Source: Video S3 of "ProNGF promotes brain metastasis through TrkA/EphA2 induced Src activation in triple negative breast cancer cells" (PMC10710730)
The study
The authors use cultured human triple-negative breast cancer cells and several models of brain metastasis to test what the growth factor precursor proNGF, the receptors TrkA and EphA2, and the kinase Src do in it.

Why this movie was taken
MDA-MB-231 cells overexpressing kinase-dead TrkA (TrkA-KD) and carrying an ECFP/YPet FRET biosensor for Src were filmed live on an in vitro human blood-brain barrier: a layer of brain-like endothelial cells on a porous, Matrigel-coated insert. Cancer cells are added on the upper (luminal) side; proNGF is on the lower (abluminal) side. This is the luminal view; a companion movie gives the abluminal view. Single panel, confocal. Colour is the computed emission ratio, a readout of Src activity, running from dark blue through purple and orange to white; no colour key is shown, but warmer presumably means higher. The endothelium has no stated marker here. Printed clock 00:00 to 07:40 hours (read as h:min), about 20 min per distinct frame (inferred). Scale bar length not stated for the movie.

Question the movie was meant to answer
Does Src activity in the cancer cells change while they are on the barrier, and if so, when and where in the cell?

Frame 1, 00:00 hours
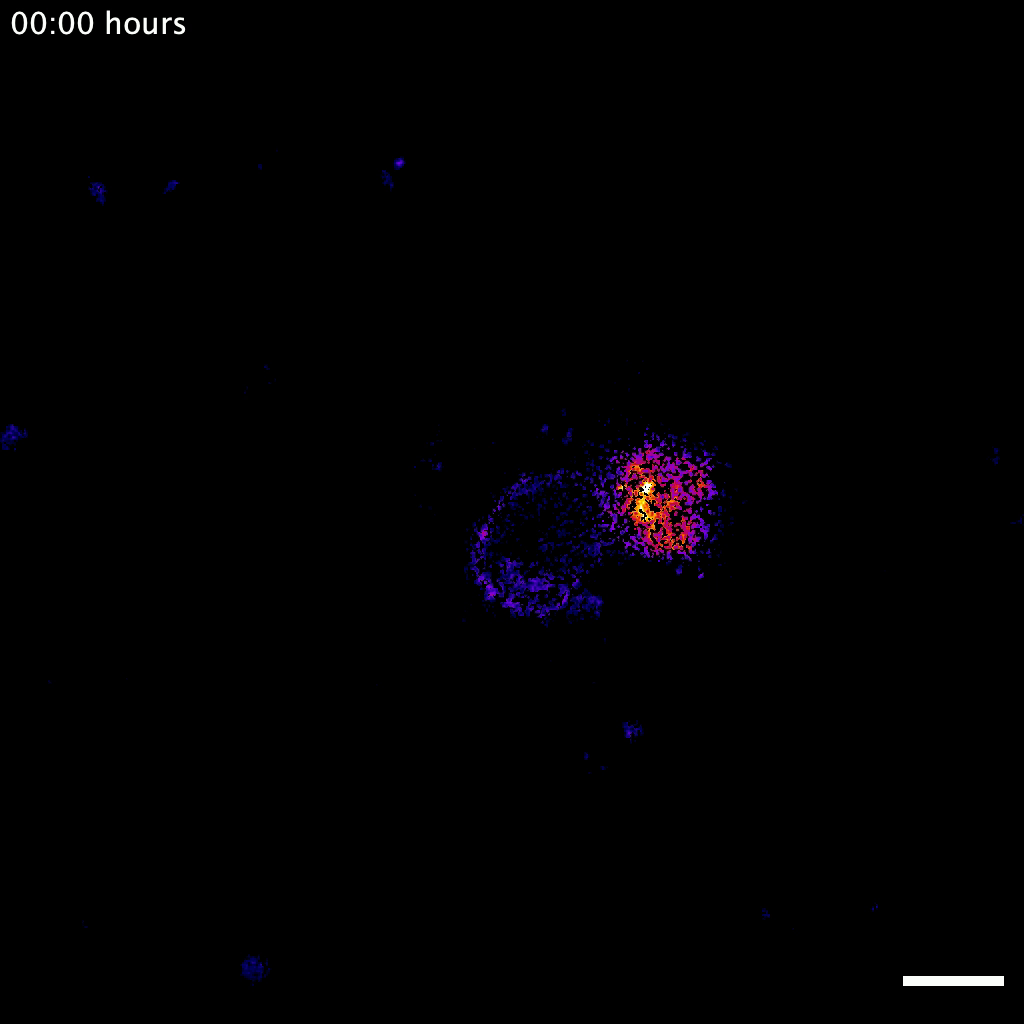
The cancer cells here sit on the blood side of a model blood-brain barrier, a sheet of brain-like endothelial cells that is unmarked and so invisible, with proNGF placed beneath it as if released from the brain. To cross, a cell must attach, push protrusions between or through endothelial cells (breast cancer cells have been seen taking the route through them, PMC6433661) and remodel its adhesions. In other motile cells, Src drives much of this. The biosensor reports it: when Src phosphorylates its substrate segment, the segment binds the sensor's own SH2 domain, and the change of shape alters FRET between ECFP and YPet. Kinase-dead TrkA cannot phosphorylate targets, so a Src response to proNGF would need a kinase-independent route, perhaps through EphA2, or endogenous TrkA, if present.

Src activity is already uneven. A compact, rounded body has a high ratio, strongest in an off-centre patch rather than along its edge. Against it lies a larger body with a low ratio, mostly at its rim and one end. These are probably two touching cells in different states. They look rounded in this plane, but the companion barrier-side view shows a sensor-bearing cell already spread below at this clock time, one end lying under the larger body. Crossing may therefore have begun. A single frame cannot show whether proNGF caused the difference.

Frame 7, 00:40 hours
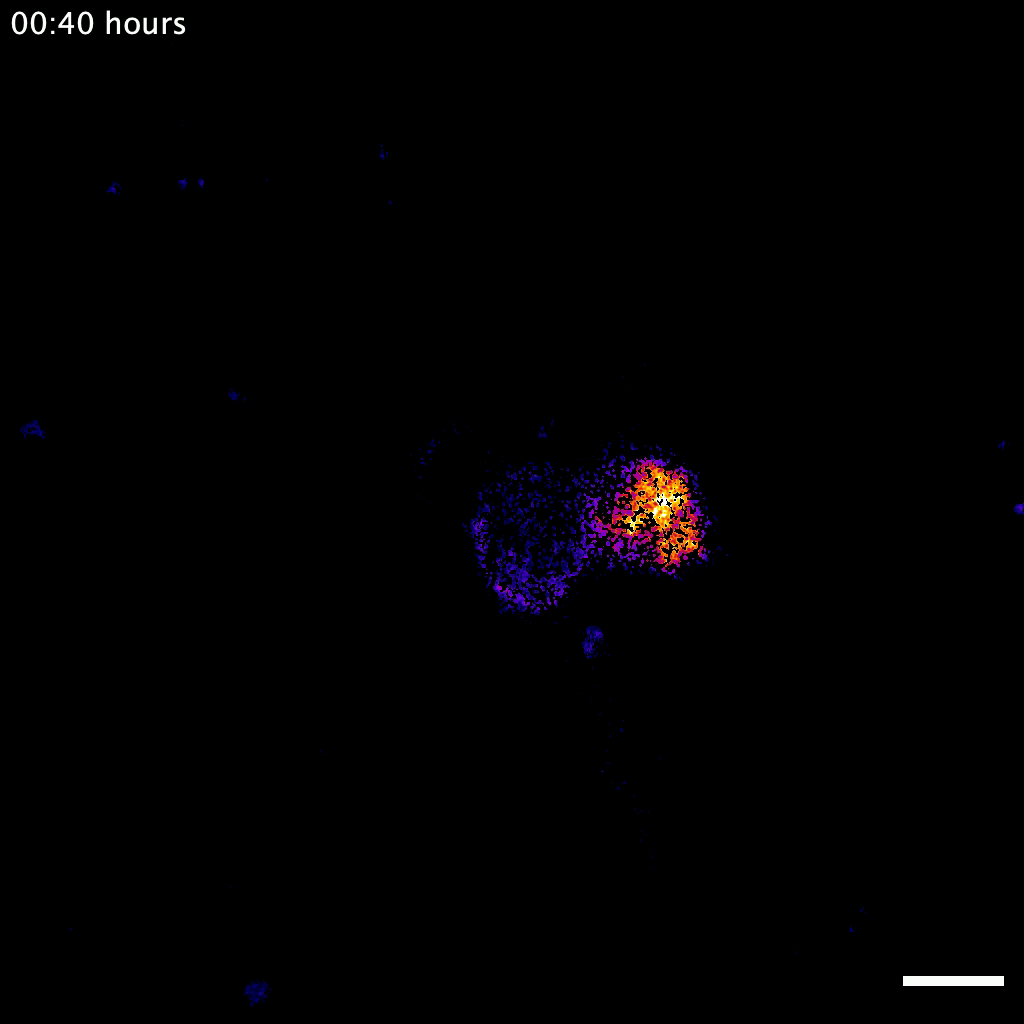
Src activity jumps in the rounded cancer cell within the first 20 minutes and changes place within it, then holds, while the cell hardly moves or spreads. The high-ratio zone began as a small patch on the side nearer the neighbouring body. By 20 minutes it is a much larger, stronger zone on the far side, and by 40 minutes it extends along much of that half, leaving the contact side lower, with little change in the cell's total. Such shifts are plausible because Src can switch on and off within minutes and phosphatases reset the sensor. In MDA-MB-231 cells settling on fibronectin, a related Src sensor also rose over the first hour of adhesion (PMC4935953), so adhesions being made beneath the cell are one possible cause, although a rounded cell rolling or tilting through the focal plane could look similar.

The larger body stays low, so the rise is not shared. A small low-ratio piece that lay at its edge is separate by 20 minutes and farther off by 40 minutes, perhaps a pinched-off fragment, a protrusion whose link is out of focus, or debris. Without a proNGF-free comparison, the trigger remains unknown.

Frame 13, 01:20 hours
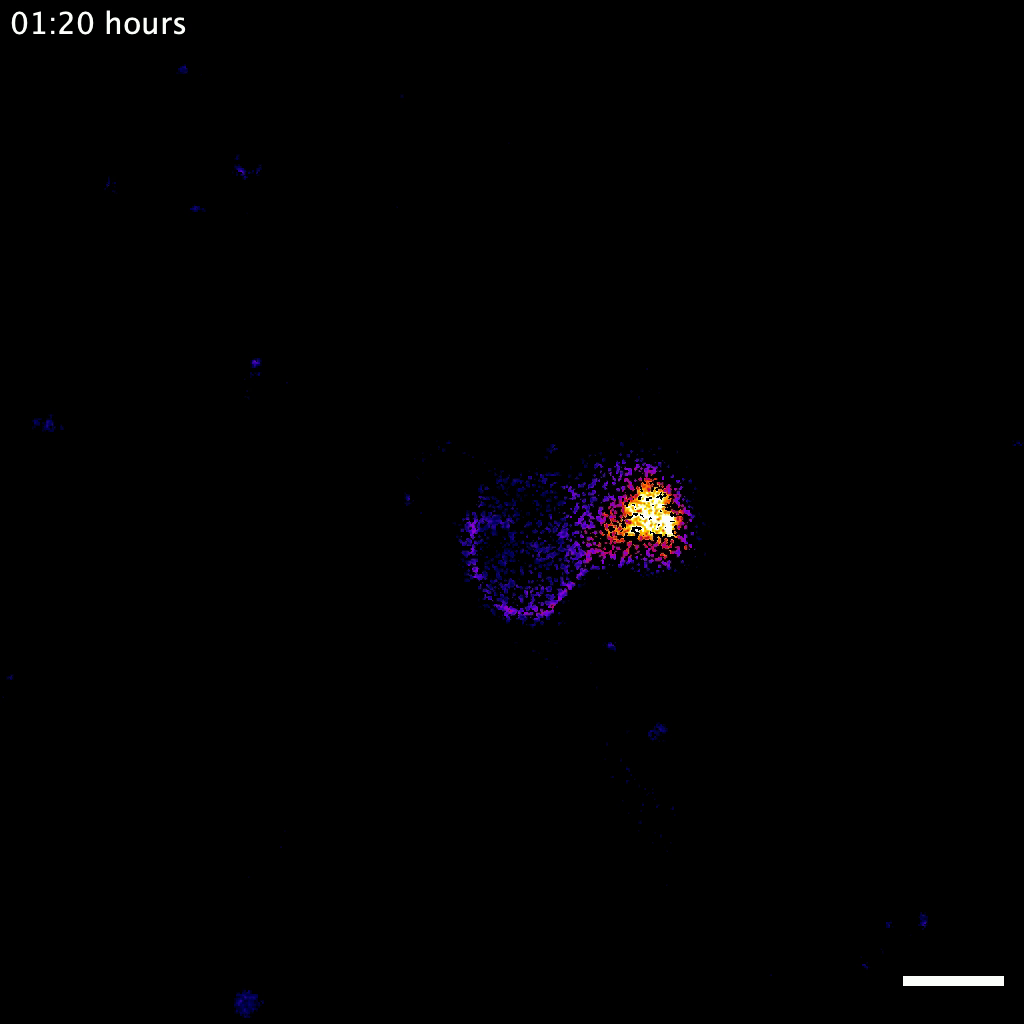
Src activity in the rounded cell gathers into a more compact, stronger zone. At 40 minutes, a high ratio filled much of the half facing away from the neighbour, with only scattered spots at the top of the scale. By 1 h a core had formed, much of it already at the top of the scale, and by 1 h 20 min the saturated part is larger still while the zone around it has shrunk and dropped. The cell's total signal changes little, and it keeps roughly its size and place, so this is a redistribution of signalling without visible spreading. Sensor diffusion would tend to blur such a hotspot, so keeping it probably takes sustained local Src activity, with phosphatases resetting the sensor around it. An adhesion or invasive contact beneath the cell could do this, or an internal membrane pool; in other cells, unstimulated Src sits on endosomes around the nucleus (PMC2517613). One optical plane cannot separate them.

The larger body stays low, and the low-ratio junction remains continuous, so one two-lobed cell is still possible. The supposed fragment has dwindled to a speck like others in the background, so it was probably debris or noise.

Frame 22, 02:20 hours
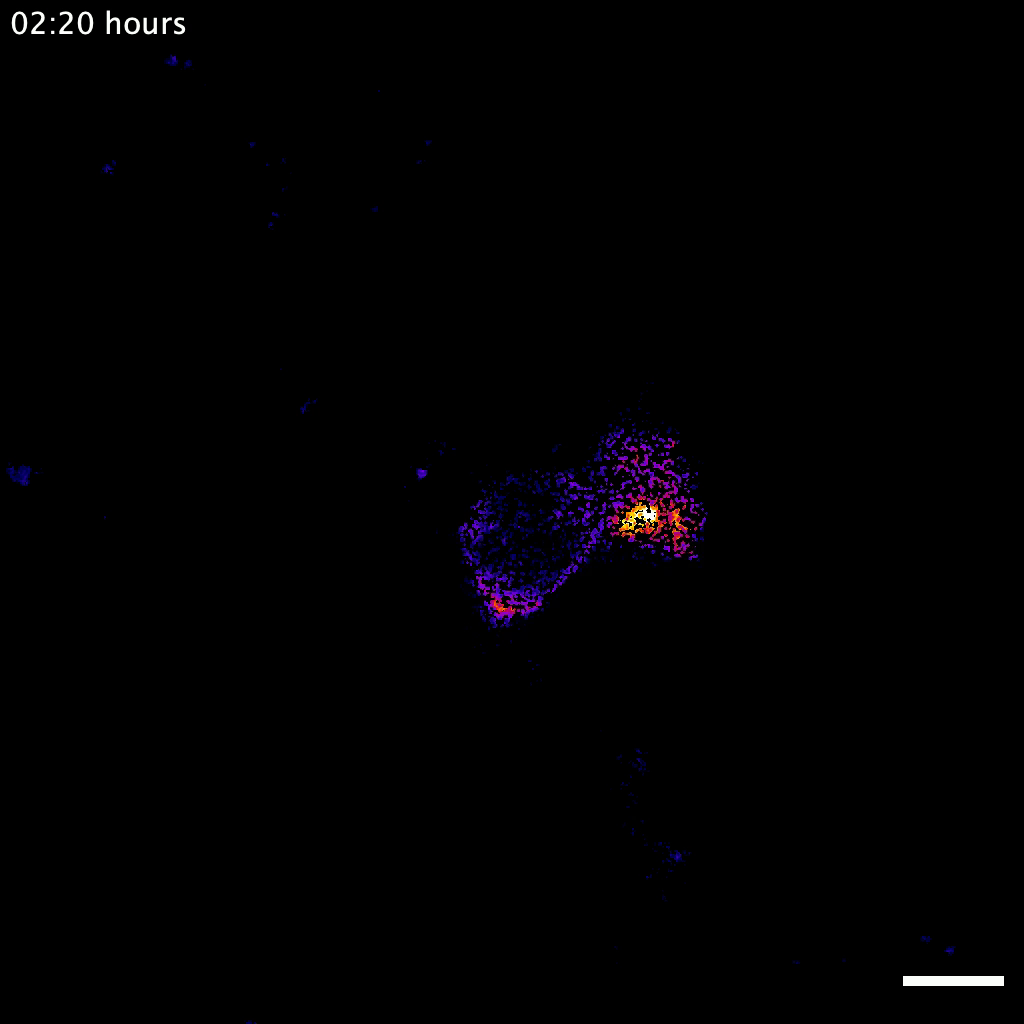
Src activity in the rounded cell stays concentrated for most of the hour, then falls sharply as the cell changes shape. The hotspot loosens at 1 h 40 min and is compact again at 2 h, but by 2 h 20 min only a small core remains, with a weaker patch beside it, and the cell's summed signal has about halved in 20 minutes. Phosphatases could reset the sensor this fast once local Src activity drops. Meanwhile the cell bulges sideways into a broad lobe with a low to moderate ratio, its first clear shape change. Perhaps adhesions holding it round have turned over. Sinking toward the barrier is an unlikely explanation, because the faint trace of this cell in the barrier-side view drops at the same time; tilting or lifting away remains possible.

The larger body no longer stays uniformly low: its rim farthest from the rounded cell rises gradually and now holds a small hotspot. Because the rise began before the other fell, simple transfer between lobes is unlikely. In the companion view, the cell lying partly beneath this body also becomes more active between 2 h and 2 h 20 min. Src may be acting at a cortical adhesion or early protrusion there, but a link through the barrier is not visible.

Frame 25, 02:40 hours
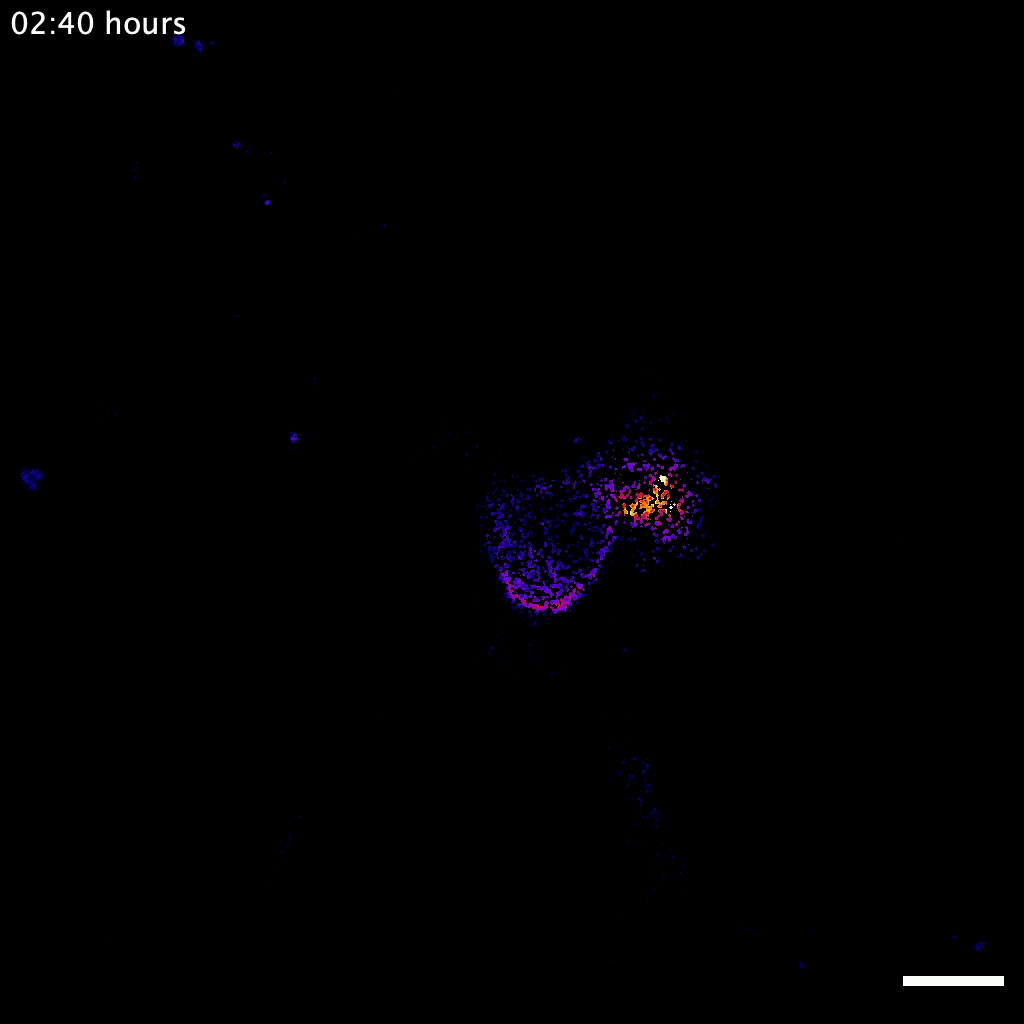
Src activity becomes less concentrated in both bodies. In the rounded cell, the compact core breaks into a looser, moderately high zone with only specks still at the top of the scale. The lobe that bulged out at 2 h 20 min drops to a low ratio, and a sparse low-ratio fringe now surrounds the active centre on most sides. Phosphatases may be outpacing Src in the periphery while kinase activity persists centrally. The fringe could be thin, spreading cytoplasm, but out-of-focus signal would look similar, so the bulge cannot yet be read as a committed protrusion.

In the larger body, the rim hotspot gives way to a weaker, continuous arc along the same end, which becomes smoothly rounded as the outer flank draws in toward the neighbour. This weakens my suggestion of a single adhesion or early protrusion there: Src signalling along a contracting cortex now fits better, although a thicker edge could also favour signal at the rim. The junction persists, and no crossing is visible.

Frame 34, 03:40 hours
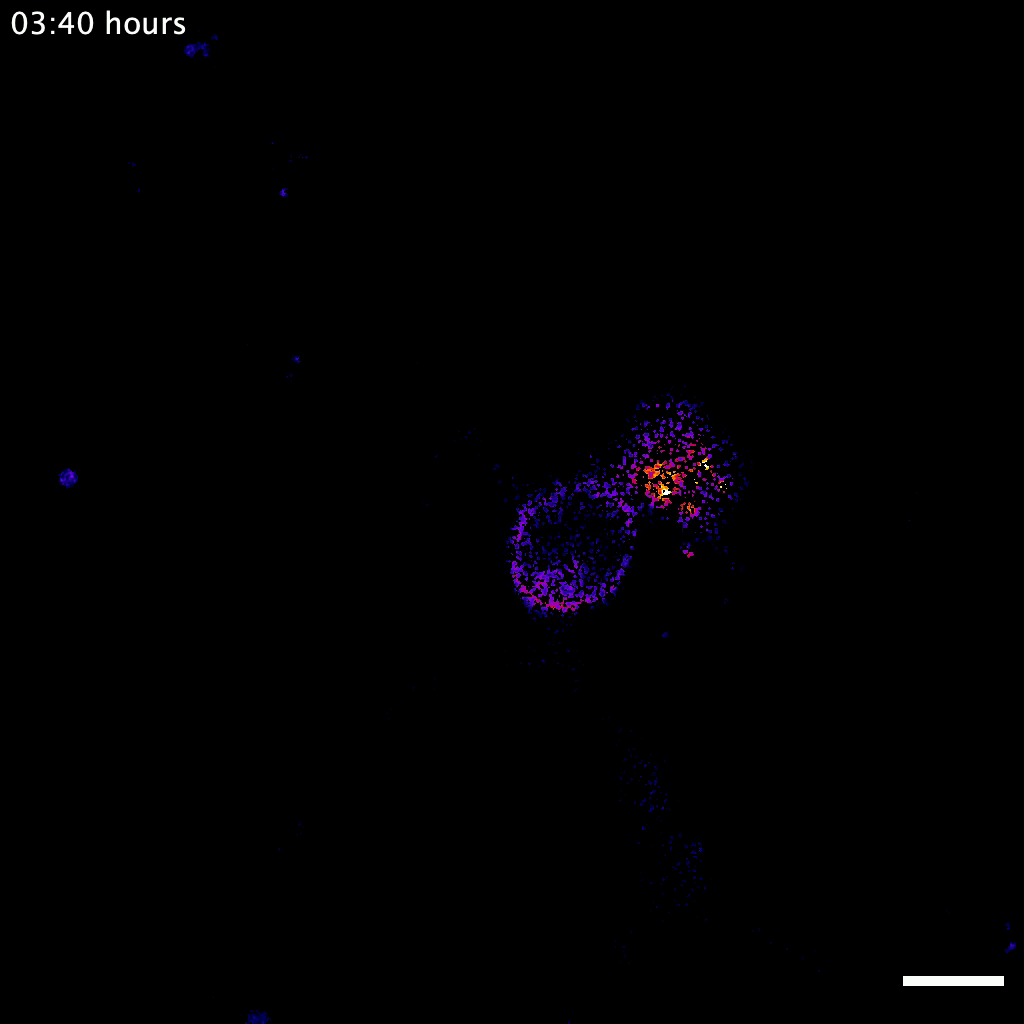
Src activity in the rounded cell rebounds only partly, spreads and then falls again as the cell changes shape, so the decline that began at 2 h 20 min is lasting. By 3 h a stronger high-ratio band crosses the cell, and by 3 h 20 min it reaches a corner on the side away from the neighbour, but its summed signal recovers to only about half of the 2 h level and by 3 h 40 min is back near that of 2 h 40 min. The corner is then sparse, with a small isolated piece beyond it, while a low-to-moderate lobe fills out another side and the strongest zone sits back near the junction. The cell probably tried an extension, withdrew it and pushed out elsewhere; active Src can speed adhesion turnover during such probing, but refocusing could contribute.

The larger body rounds into a rim around a very dim interior, keeping a weak Src crescent at its far end; an inner spot appears, then fades. The dim interior may be a nucleus or vacuole, or simply low sensor signal. Beyond that end, a very faint outline of a branched process and a finer strand can be made out by 3 h 40 min. In this plane neither body is seen to cross.

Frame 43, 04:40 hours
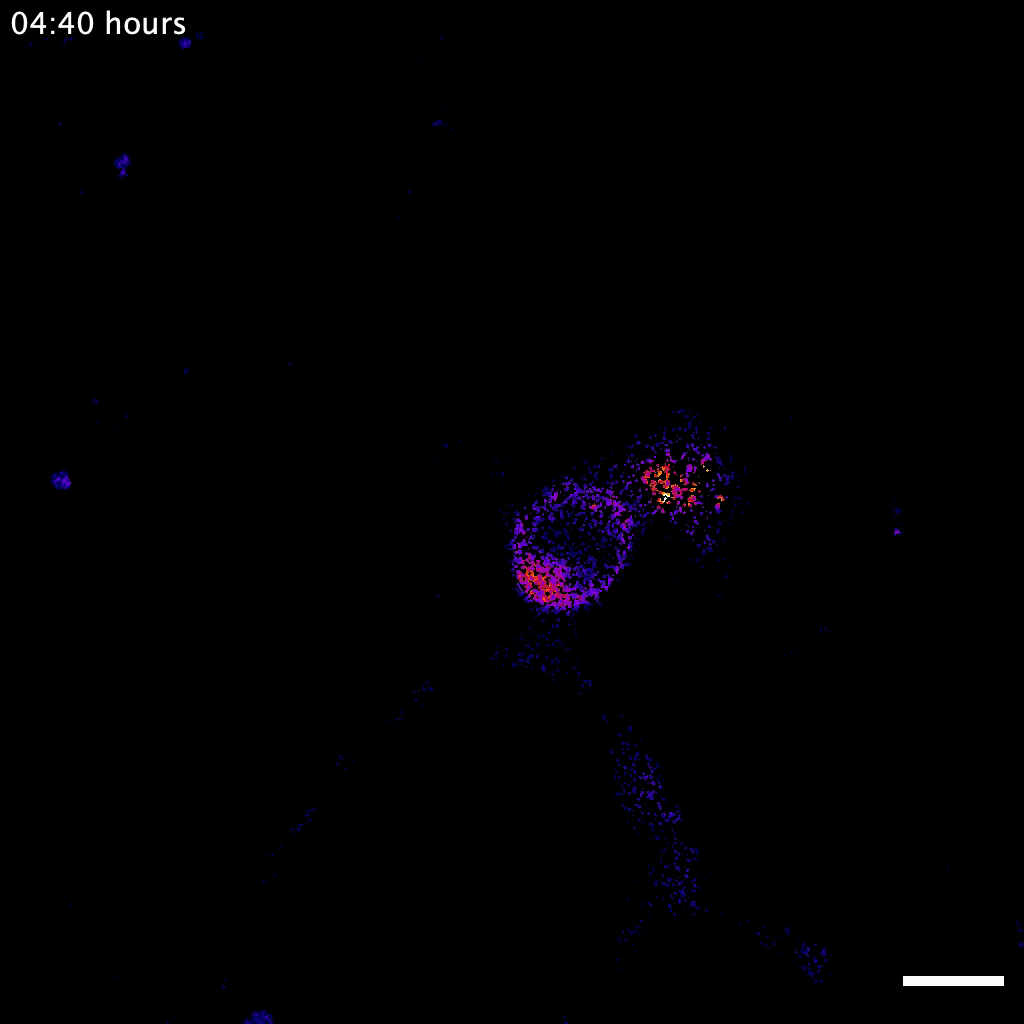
Src activity now builds in the larger body, at the end facing away from the rounded cell. Its weak crescent strengthens by 4 h, runs partway up the outer flank by 4 h 20 min, and by 4 h 40 min is a broad patch reaching inward from the rim. A local Src pool is probably outpacing phosphatases there. In the barrier-side view, the cell lying partly beneath this body brightens abruptly between 3 h 40 min and 4 h, so both rise at about the same time.

Just beyond the active pole, a long, low-ratio, branching structure becomes clear at 4 h, with a finer strand diverging on the other side from the same low-ratio base. Traces of its main branch lay at the same place from the first hour and the whole outline was faintly present at 3 h 40 min, so it came into focus or gained signal rather than growing out. It may be the larger body's processes spread along the barrier, perhaps following endothelial borders, or another thin cell. If it belongs to this body, Src is high at its base and low along it, which revives the adhesion or protrusion idea I had weakened.

The rounded cell keeps its core, but its outer lobe thins and the isolated piece is gone. Crossing is not visible in this plane.

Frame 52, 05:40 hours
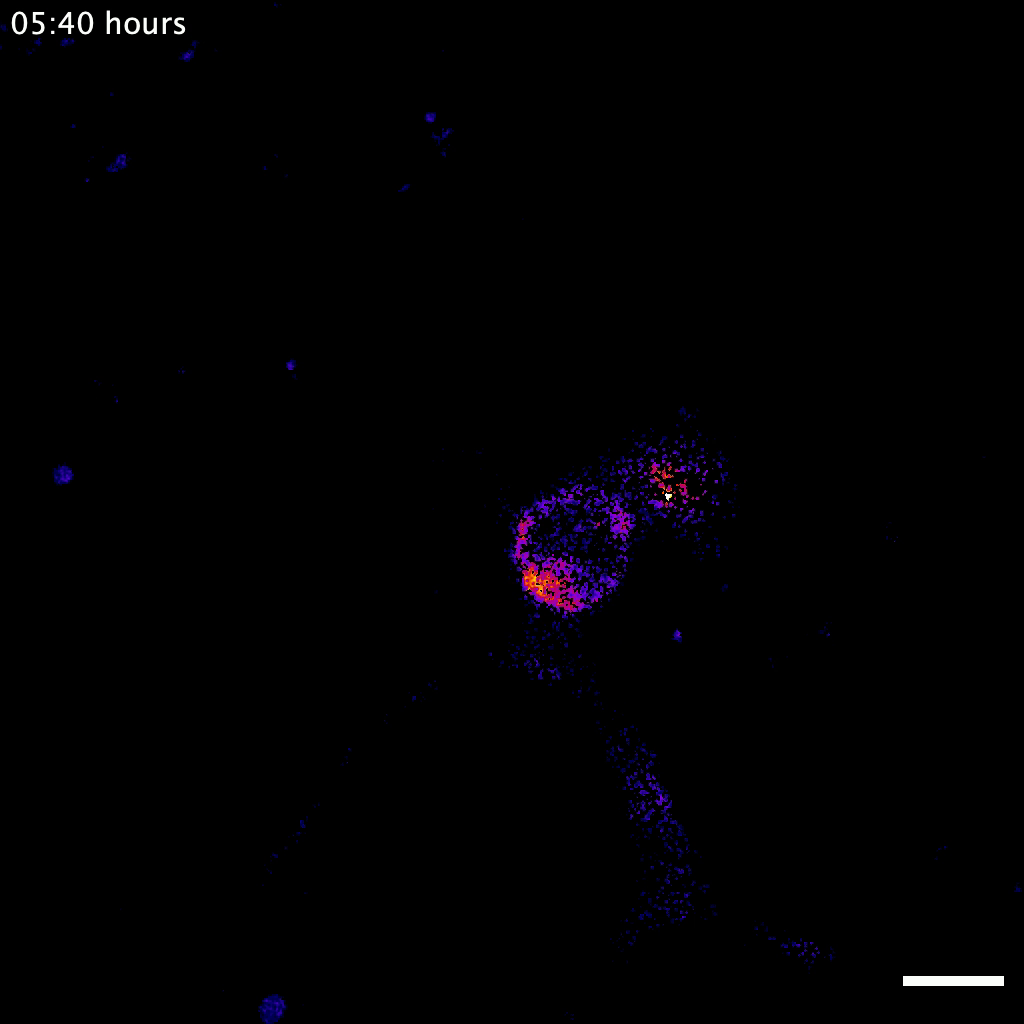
Src activity is shifting its balance from the rounded cell to the larger body. The rounded cell's active zone is still strong at 5 h, then thins, leaving by 5 h 40 min one compact spot at the top of the scale among weaker patches and little more than half its 5 h signal. Phosphatases are probably resetting the sensor around a persistent local Src pool. Sinking toward the barrier is less likely, because this cell's faint trace in the barrier-side view does not rise, although a move upward out of focus could also thin it.

In the larger body, the pole patch holds steady until 5 h 20 min, then sharpens into its strongest signal yet, on the outer side of that pole. The outer rim and a small patch at the junction also rise, so Src now appears active at several cortical sites, perhaps adhesions, though the flank signal has fluctuated.

The branching structure stays put at a low ratio, neither advancing nor retracting clearly. Sparse signal bridges it to the active pole, which favours an anchored process of this body, but an overlapping thin cell remains possible. No crossing is visible in this plane.

